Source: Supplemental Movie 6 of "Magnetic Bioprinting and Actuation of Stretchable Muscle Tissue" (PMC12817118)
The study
The authors load muscle precursor cells with iron oxide nanoparticles, use magnets to assemble them into scaffold-free, wrench-shaped tissues, and clip these between two magnetic needles for culture, with or without stretching. They use mouse C2C12 myoblasts and myoblasts derived from human induced pluripotent stem cells (M-hiPSC).

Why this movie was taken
It is part of the functional tests of the human tissues. From the text it should be an M-hiPSC tissue after 3 days of culture; which of the three cell lines, and whether it had been stretched (0% or 100%), is not certain. The tissue was loaded with Fluo-4 AM (grey, brighter when calcium rises), detached from its needles and filmed live in one field on a spinning-disk microscope. Acetylcholine (ACh, 1 mM final) was added about 1 min into the recording; a red label marks the treatment. Clock 0 to 180 s; the file has 341 frames, about 0.5 s apart on average (acquisition was every 100 ms). Scale bar 100 µm.

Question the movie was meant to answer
What do the calcium signal and the tissue do before and after acetylcholine is added?

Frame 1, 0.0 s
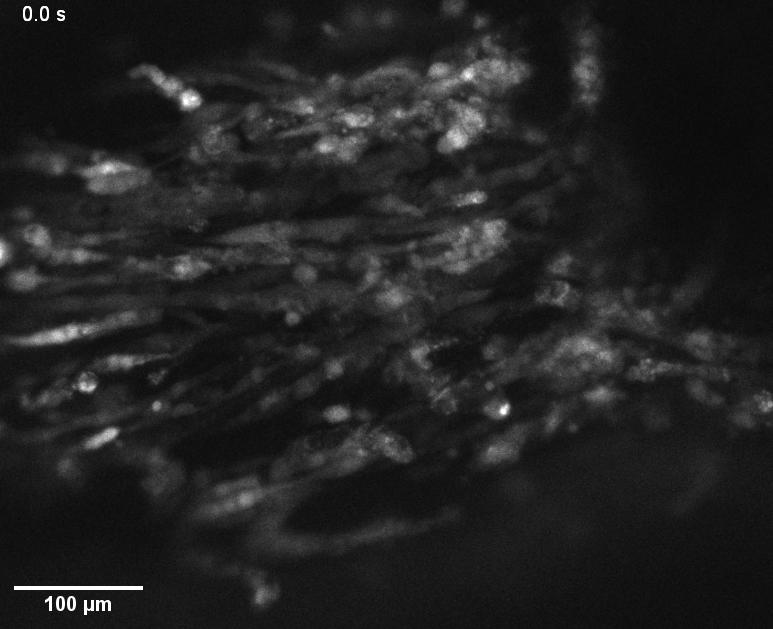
This tissue is a scaffold-free bundle of human myogenic cells, probably a mix of unfused myoblasts and young myotubes after three days. Many are drawn out into slender, roughly parallel spindles, tens of micrometres to over 100 µm long, fanning apart in places; this common axis would let their forces add up. Fusion cannot be judged, because neither nuclei nor membranes are labelled.

In skeletal muscle, acetylcholine opens nicotinic receptors, cation entry depolarises the membrane, and voltage-sensing Cav1.1 channels trigger ryanodine receptors to release calcium from the sarcoplasmic reticulum. Calcium binding to troponin then lets myosin pull on actin, and SERCA pumps restore rest. Without nerves here, bath-applied acetylcholine stands in for the motor neuron, testing whether the cells have built this chain: Fluo-4 reports the calcium step, tissue movement the contractile one. Freed from its needles, the tissue can shorten against little load.

Before the drug, most elongated cells are dim, consistent with low resting calcium. Scattered rounded or granular cells are brighter; they may be stressed or dying, hold more dye, or have sequestered it in organelles, since single-wavelength Fluo-4 brightness also depends on loading and thickness. One frame cannot exclude spontaneous activity, so each cell's change over the coming minute is the real baseline.

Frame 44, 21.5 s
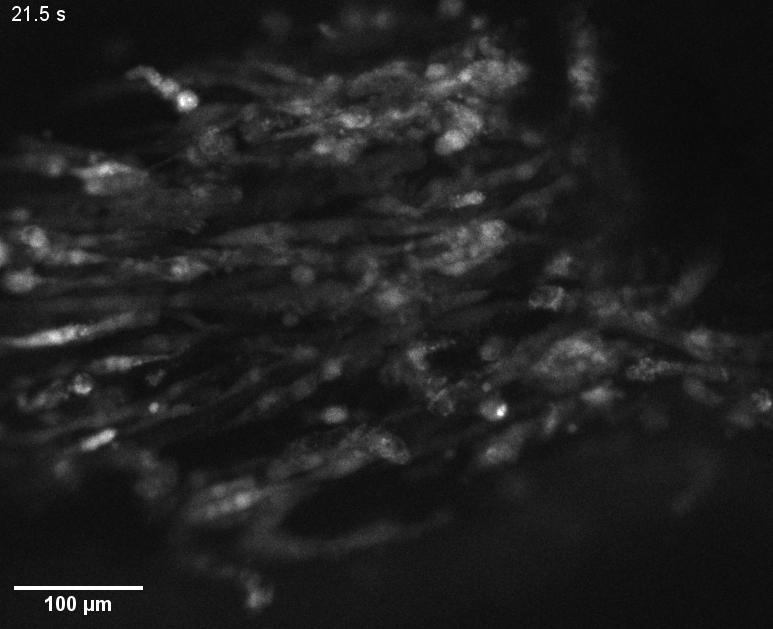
Single cells are already raising calcium on their own without acetylcholine, while the tissue as a whole stays at rest. About ten cells show brief Fluo-4 rises in this interval. The clearest is a central spindle that roughly triples its signal within about a second near 10 s and then decays over some 10 s, while its neighbours hold steady; a small cell amid the lower spindles flares near 3.5 s and again, more weakly, near 19 s. A quick rise and slow fall confined to one cell fits calcium release followed by pumping, and a focus shift would not produce it. Muscle cells made from human pluripotent stem cells are known to show spontaneous calcium transients (PMC5760720). Nothing spreads through the bundle, and most elongated cells stay dim. The general dimming of about a tenth fits photobleaching better than a calcium fall shared by every cell.

One small rounded cell amid the spindles loses about half its signal over several seconds from about 3 s and does not recover. It may have lowered its calcium, leaked dye or left the focal plane.

The bundle moves only about 2 µm, mostly together, and does not shorten, which suggests settling of the unanchored tissue rather than contraction. Rounded and granular cells mostly remain bright, favouring lasting differences in dye or cell condition over brief calcium transients.

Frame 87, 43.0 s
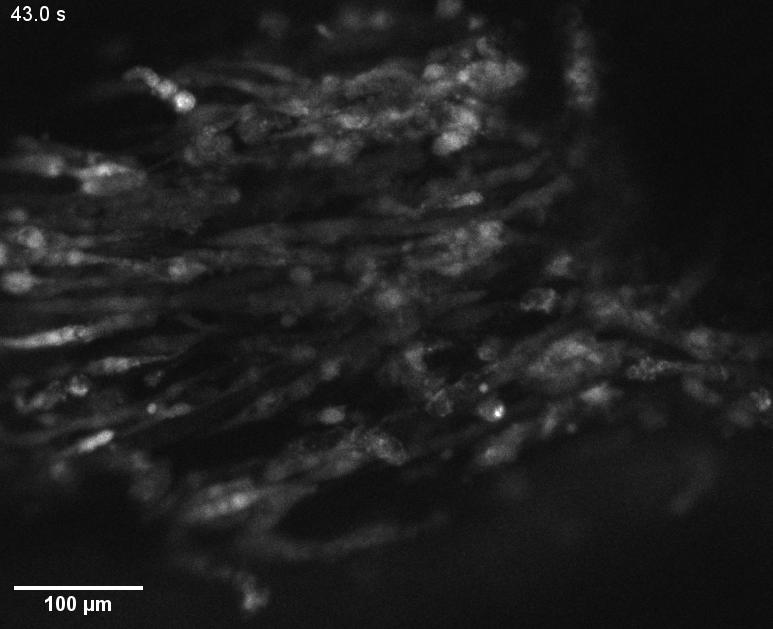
Acetylcholine has not been added yet, but spontaneous activity goes on in scattered single cells: more than ten brief Fluo-4 rises occur in this interval. One long spindle brightens at about 25 to 28.5 s and is dim again by 32 s. A slender cell closer to the bright rounded cells then stands out at 32 to 36 s and fades by 39.5 s. A cell at the upper flank peaks near 34 s, and the small lower cell that flared near 3.5 and 19 s fires again at 41 s, more than doubling its signal in a second or two. Their neighbours stay steady, which argues against a shared focus shift. Most cells are still quiet at any one moment, but a good number are active in turn.

Lasting several seconds, these rises outlast a single twitch transient, which is typically over in under a second. They might reflect slow store release through IP3 receptors in immature cells, or repeated depolarisation. Repeated firing of one cell shows that its stores refill within about 20 s. The rises do not spread across the bundle, and none visibly shortens the tissue. The drift of a micrometre or two and the general dimming continue, consistent with settling and bleaching.

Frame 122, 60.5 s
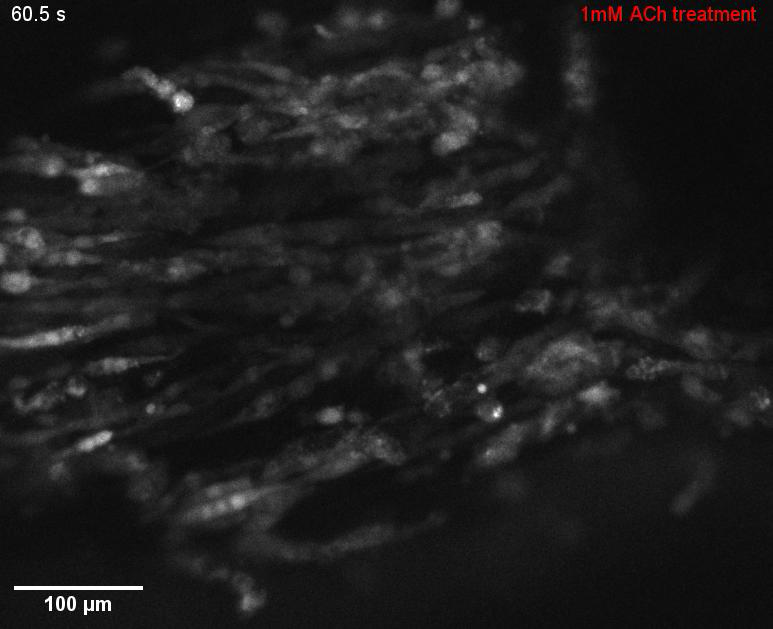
The tissue is still without a collective response as acetylcholine is introduced: the treatment label is on by 60.5 s, but no group of spindle cells has brightened together and the bundle has not shortened. Nicotinic channels open within milliseconds of binding, so if these cells carry functional receptors, the lack of a response probably means the drug has not yet mixed and diffused into the bundle. The label marks its addition, not its arrival at the membranes.

Spontaneous transients continue through the preceding 17 s in ten or more single cells. A small cell beside a bright elongated one doubles its signal near 50 s, as it had near 28 s, and an arched cell at the upper flank more than doubles near 56 s and is almost back to rest by 60 s. This ongoing firing is the background against which any drug effect must stand out: a later rise in one cell would mean little, a rise shared by many cells would mean more. The whole tissue dims a little further and drifts about a micrometre, again favouring bleaching and settling. One tiny rounded body brightens beside a vesicle-like cell, but focus could explain this.

At 1 mM, acetylcholine is known to saturate nicotinic receptors and soon desensitise them, so any response through them could be brief.

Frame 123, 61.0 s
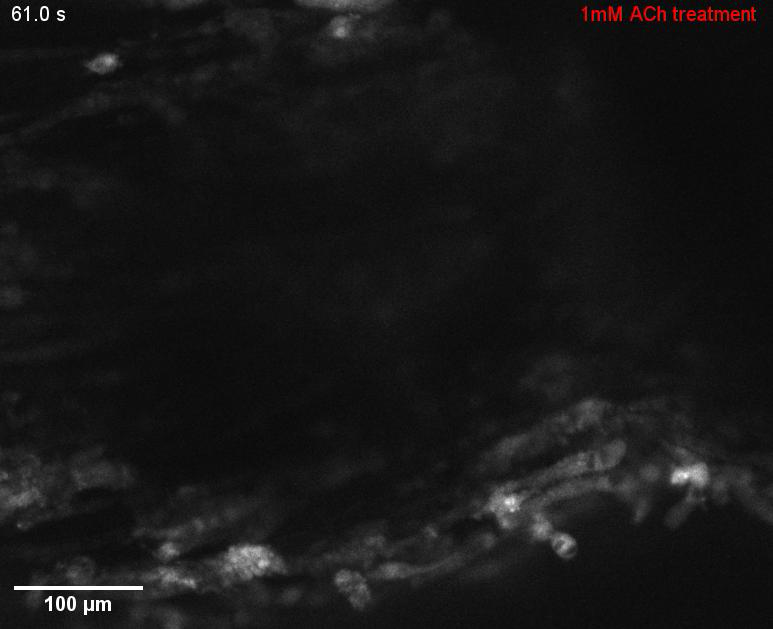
The tissue has abruptly shifted relative to the focal plane, and this probably does not reflect a calcium response. Within one 0.5 s step the spindle cells of the interior almost vanish, while cells along the lower flank become sharp, including paired elongated cells and a rounded cell with a dark, vacuole-like interior. Spinning-disk optics reject out-of-focus light, so the plane now probably cuts the flanks of a rounded bundle. The bundle moves sideways by only some 10 to 20 µm, which fits a change in depth.

Adding fluid to an unanchored tissue is the likeliest cause, though refocusing is possible. A contraction could also displace it, but no coordinated Fluo-4 rise was seen beforehand. The bright flank cells were mostly not in view earlier, so their brightness cannot be called a response to acetylcholine, and at this depth no cell can be compared with its own baseline.

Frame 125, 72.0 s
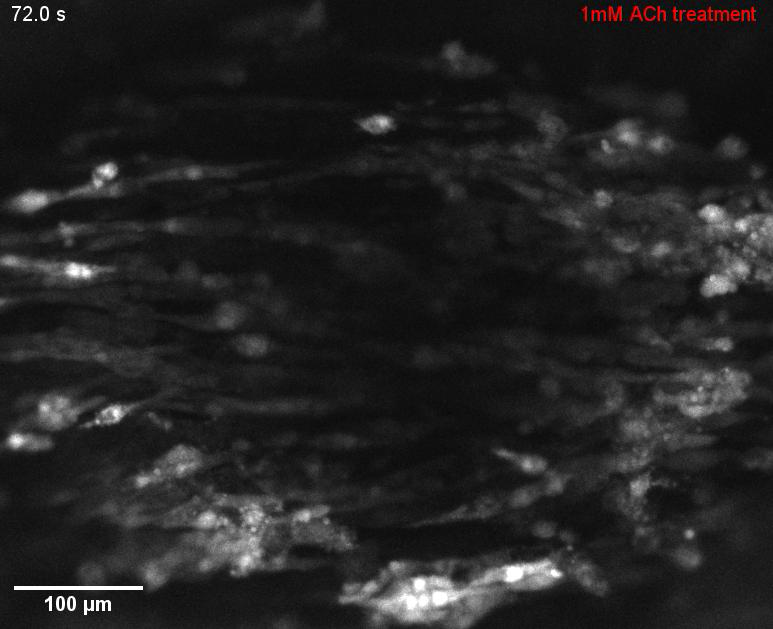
The whole tissue has been displaced while no frames were recorded: between 61.0 and 71.5 s the bundle moves by about 200 µm and turns by about 10°. Cells recognisable from 60.5 s, such as the chain of rounded bodies at the upper flank and the bright spindles, keep their arrangement, so it travelled as one cohesive piece. Fluid added with the drug is the likeliest cause, although a fast contraction hidden in the gap could have contributed. The gap also hides any prompt nicotinic response.

At 71.5 s the interior is still out of plane. By 72.0 s, without further sideways movement, its slender, parallel spindles are visible again, as expected from refocusing, and remain mostly dim, so no strong calcium rise shared by all cells is evident.

Several flank cells brighten strongly over that same half second, including a group at the lower edge with bright, rounded spots. Calcium entry and store release could do this, and surface cells would meet the drug first, but sharper focus alone could too. The spots might be nuclei, where Fluo-4 often looks bright. Whether these cells' signals now change in a stable plane is the useful test.

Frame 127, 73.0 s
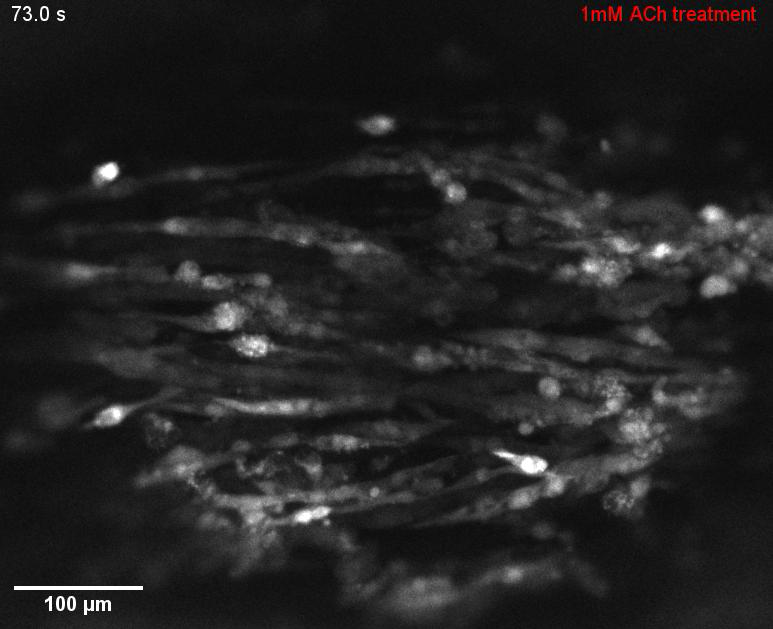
A calcium response may already be under way, but the abrupt change here is mostly another step in depth. From 72.0 to 72.5 s the bright lower-flank cells neither decay nor gain, some of them at the display limit, while cells at one end brighten by about a tenth. By 73.0 s the flank cells have blurred and dimmed together, while interior spindles and granular round cells sharpen together.

The layer now in view is nearly the one recorded before the drug, so cells can be compared with their own signal at 60.5 s. The thick-middled interior spindle is about twice as bright, the short cell and the rounded cell beside it nearly three times, and a teardrop-shaped cell toward the lower flank, barely visible before, is at the display limit. Cells of the upper flank are unchanged or slightly dimmer. Drug arriving first at the lower side would give this pattern. A rotated bundle cut at a slightly different depth could give part of it, since the rounded cell is also sharper than before.

No shortening accompanies this step: cells seen at 72.0 and 73.0 s keep their positions to within about a micrometre. Compared with 60.5 s, the central tissue is even about 2% longer along its axis, as if the displacement had stretched it slightly.

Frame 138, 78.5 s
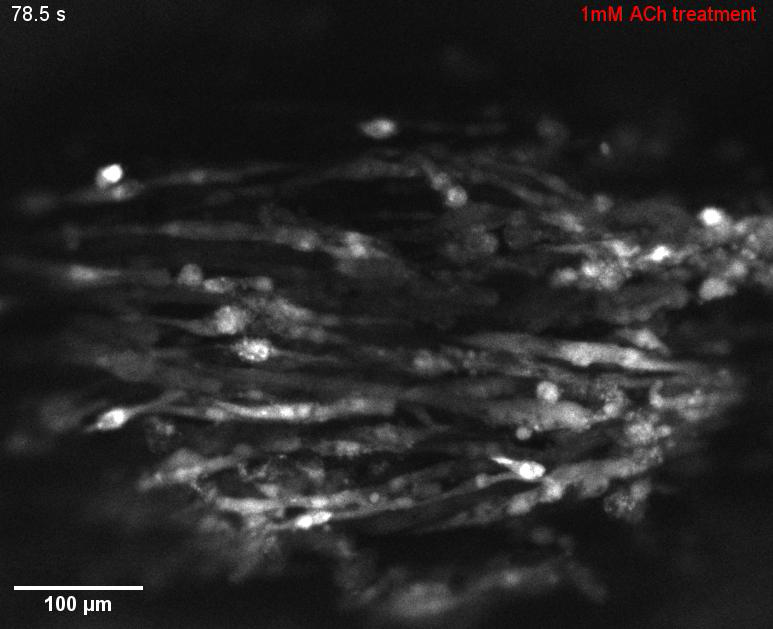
Calcium now rises across much of the tissue, the best candidate so far for an acetylcholine response. In the interior, the thick-middled spindle brightens progressively from about 74 s to nearly three times its 73 s level, and its short partner follows. About half of the bright tissue gains more than a fifth in signal while almost none loses as much. The rise is shared by many elongated cells and by some rounded ones. Other cells, including a rounded cell near one end and the chain of rounded bodies at the upper flank, stay level, which argues against focus alone.

The rise builds over seconds, unlike a twitch transient. Gradual drug arrival, sustained depolarisation or slow store release, perhaps through muscarinic receptors and IP3, could explain it. Before the drug single cells fired in turn, never so many together.

The teardrop-shaped cell sits at the display limit, so any further rise in it would be hidden. The tissue also begins to shorten, by about 0.7% along its axis, while widening by about 0.5%. In the minute before the drug it did not shorten at all.

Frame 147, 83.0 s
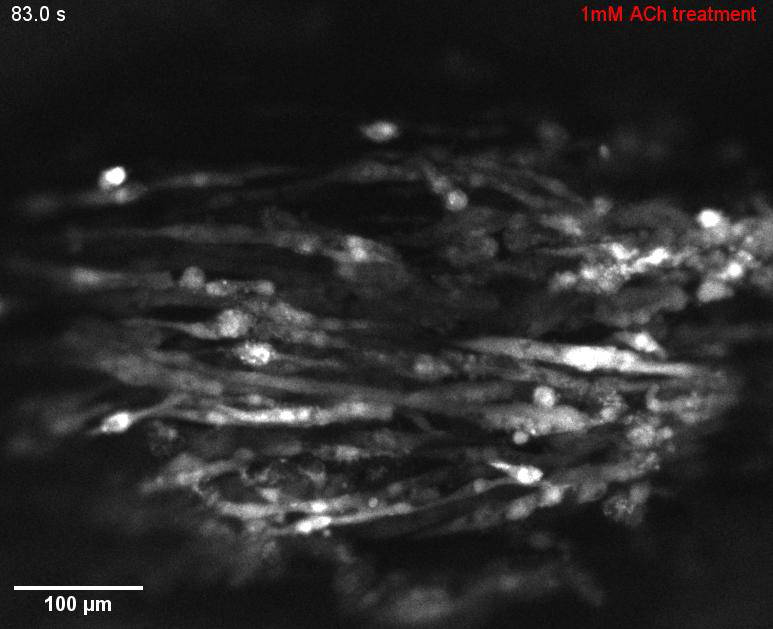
The calcium rise continues and recruits more cells, strengthening the case for a slow acetylcholine response. The thick-middled spindle keeps gaining Fluo-4 signal until its middle is near the display limit, about eight times its level just before the drug, and its tapering ends and the short cell beside it brighten too. About a third of the bright tissue gains more than a fifth. Lower-flank cells and those toward both ends are well into their rise, whereas broad cells near the upper flank have barely begun. Drug reaching the lower side first could order the cells this way, as could differences in maturity or receptor number; some slow rolling of the bundle may add to it. Cells at the display limit, such as the teardrop-shaped one, cannot show further change.

The tissue keeps shortening, by about 0.9% along its axis over this interval and 1.5% since 73 s, while it widens by about 0.5%. Simple drift would not bring both ends together. Tilting would not widen the bundle, and to foreshorten it this much would need about 10°, which should throw one end out of focus. The shortening is slow rather than a twitch. Sarcomeres, non-muscle actomyosin or elastic recoil after the earlier displacement could all drive it.

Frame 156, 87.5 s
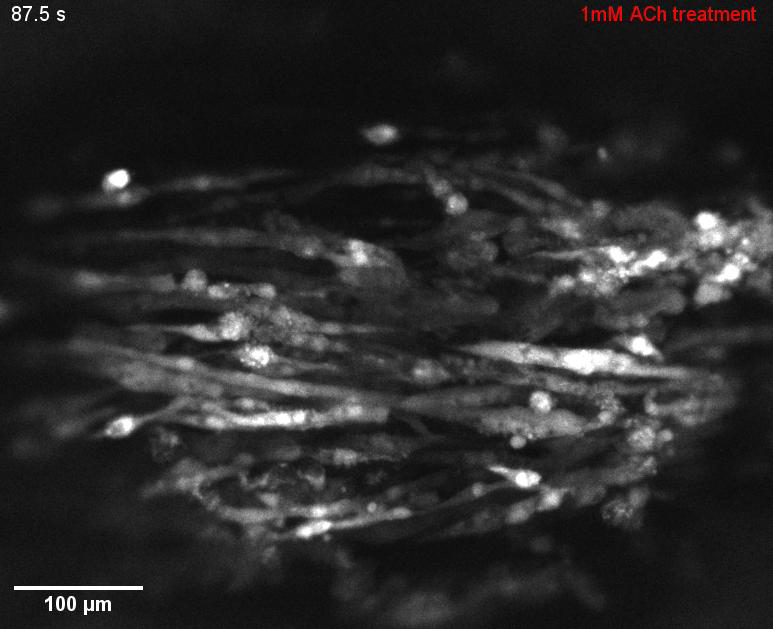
The tissue keeps shortening slowly while calcium stays high in the responding cells, so the sustained acetylcholine response gains support. It shortens by about 0.9% along its axis over these 4.5 s and widens by about 0.4%, on top of a shared sideways drift of 2 to 3 µm. Shortening together with widening is what a contracting bundle would show and tilt would not. However, the displaced tissue started about 2% longer than before the drug, so part of this may be elastic return toward its earlier length.

The thick-middled spindle holds near its peak instead of decaying, although a signal this close to the display limit could hide small changes. Toward the opposite end, broad neighbouring spindles gain Fluo-4 signal gradually along their lengths and become more distinct. Some rounded cells change little, which favours calcium, though focus may contribute. Such persistence suggests that entry or store release is keeping pace with SERCA and other removal. If nicotinic receptors desensitise at this dose, store-operated entry or muscarinic signalling could sustain it, but neither is tested here.

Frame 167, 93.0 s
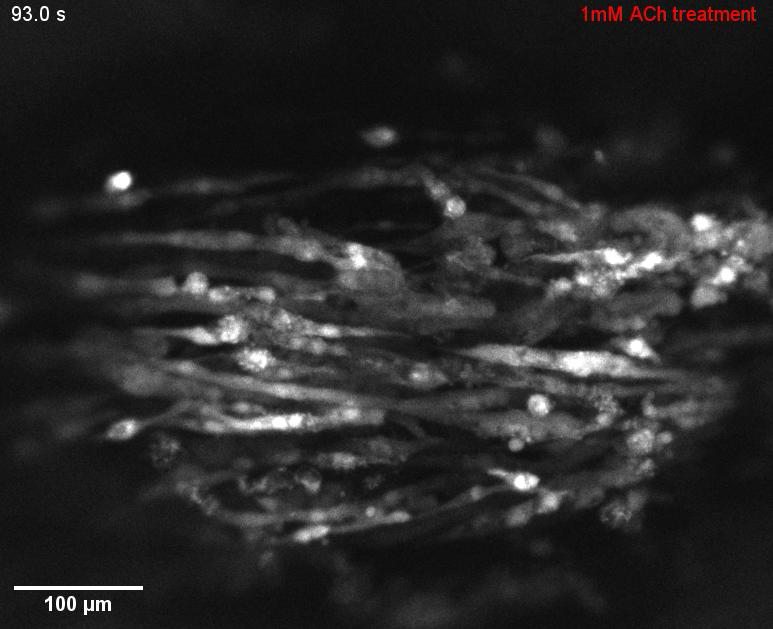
Calcium is no longer rising everywhere: the earlier responders level off or begin to fall while other cells gain. The thick-middled spindle loses a little Fluo-4 signal, and spindles toward the opposite end that rose within the last ten seconds reach their peak, so calcium removal may be catching up with entry or release. Meanwhile a slender spindle beside the granular cells brightens gradually along its length, as do broad, sheet-like cells in the upper half. The order runs broadly from the lower flank toward the upper flank. Late recruitment could reflect slower drug access or weaker receptor coupling. Lower-flank cells also blur as they dim, so a slow roll may explain part of both trends.

Shortening continues without a twitch or visible relaxation, by about 0.6% along the axis over this interval and nearly 3% since 73 s, with slight further widening. Measured against 60.5 s, the central tissue is now close to its original length but 2 to 3% wider. Slow contraction and elastic recoil after the displacement both remain possible.

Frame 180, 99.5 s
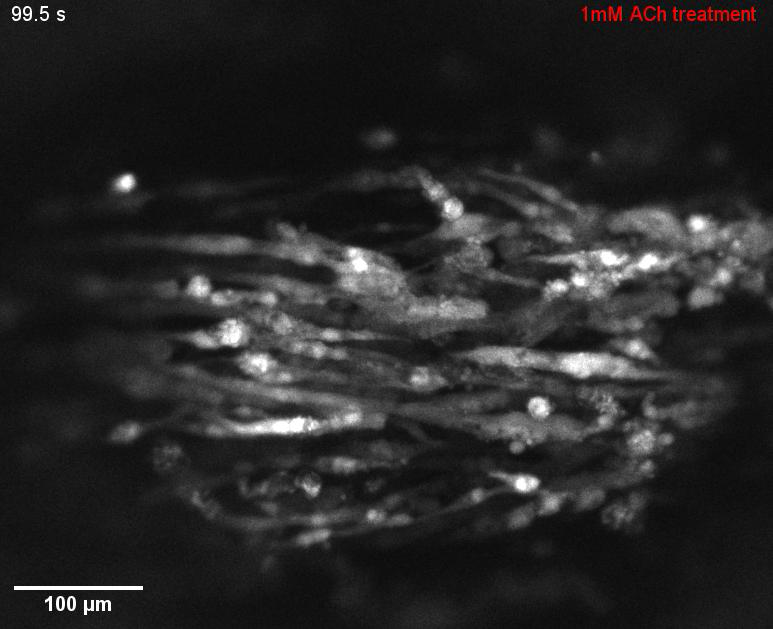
The calcium response is now moving through the tissue rather than growing in all of it at once. Two adjoining broad cells in the upper half gain Fluo-4 signal progressively, while the slender spindle beside the granular cells, recruited just before, fades by 99.5 s, so its rise lasted only several seconds. The thick-middled interior spindle dims slightly. About a fifth of the bright tissue gains and a fifth loses. Each cell seems to balance entry or release against removal on its own schedule, but the schedules are ordered: cells of the lower flank rose first, and cells near the upper flank rise some ten seconds later. This is too slow for electrical spread and could be drug working its way in. Crisper texture in the broad cells and blur at one end show that changing depth exaggerates both gains and losses.

Shortening continues at about the same pace, 0.6% along the axis, while widening has become slight, about 0.15%. The bundle has begun to rotate in plane by about half a degree, which explains why one end seems to move inward less evenly than the other. No twitch or relaxation is visible.

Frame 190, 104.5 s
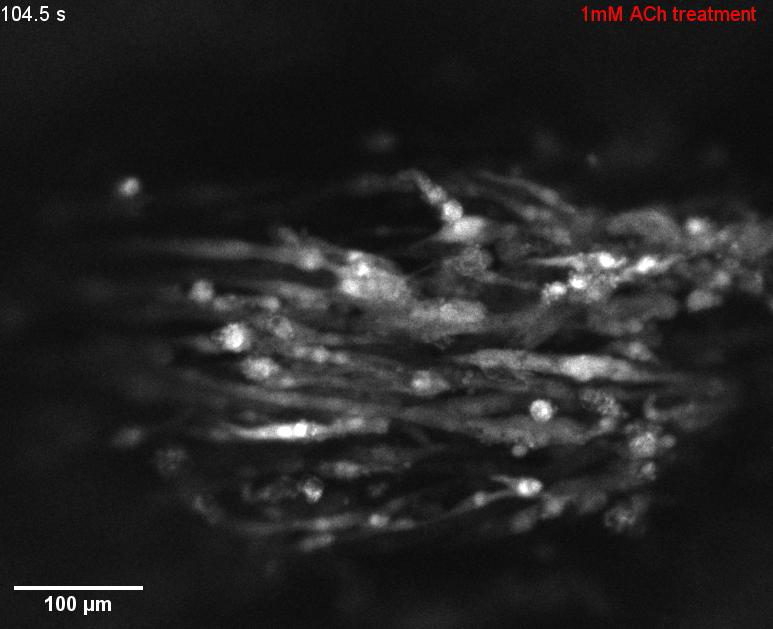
Calcium stays raised in part of the tissue but keeps redistributing between cells. The broad upper-half cell recruited in the previous interval gains further Fluo-4 signal, mainly at one end, and a short cell at the upper flank, beneath a chain of rounded bodies, brightens to several times its pre-drug level. Meanwhile a thin process in the interior and several elongated cells near one end fade. Both large interior spindles remain bright, but their tapering ends dim while one or two rounded spots stand out at mid-length. These spots are probably nuclei, where Fluo-4 often looks bright; two in one spindle would hint at fusion, though adjacent cells could look the same. Changing depth could also expose them, so a separate nuclear calcium signal cannot be claimed.

Shortening continues, by about 0.6% along the axis, with another half degree of in-plane rotation, which makes the two ends appear to move unequally. The tissue hardly widens further. Slow contraction or elastic recoil fits better than tilting, without a twitch or visible relaxation.

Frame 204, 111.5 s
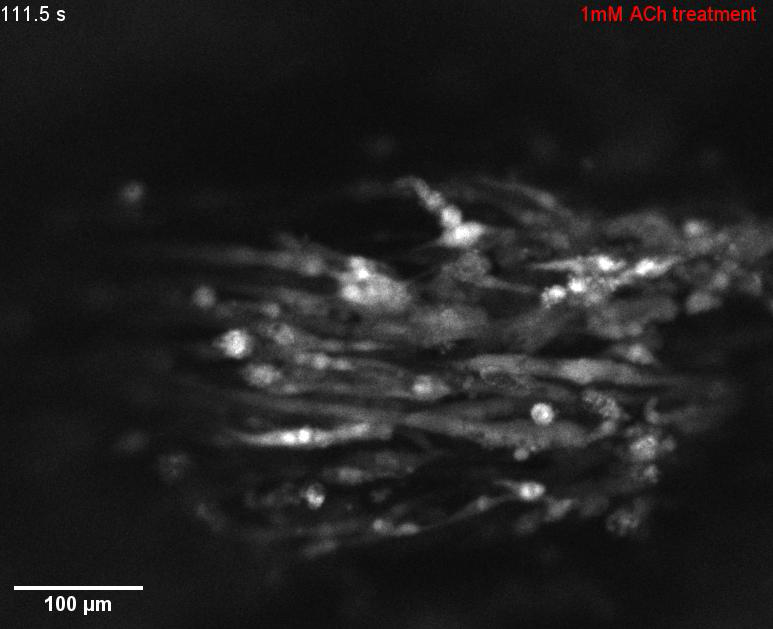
Calcium is now falling in several of the responding cells, so removal by SERCA and surface pumps is probably outpacing entry and release there. Of the two adjoining broad cells recruited from about 95 s, one loses Fluo-4 signal progressively and much of its outline by 111.5 s, giving it a rise and fall of roughly 15 s, while its partner stays bright. The large thick-middled spindle also dims, especially at its swollen middle. The other bright interior spindle and the short upper-flank cell hold their signals. Such different fates suggest separate calcium control, but rounded cells at one end blur as well, so depth drift and bleaching contribute.

Shortening is slowing: the tissue loses about 0.4% of its length over these 7 s and no longer widens. In-plane rotation of about 0.6° and a sideways drift of about 4 µm now dominate what the ends appear to do. The tissue does not re-lengthen, so this is not relaxation.

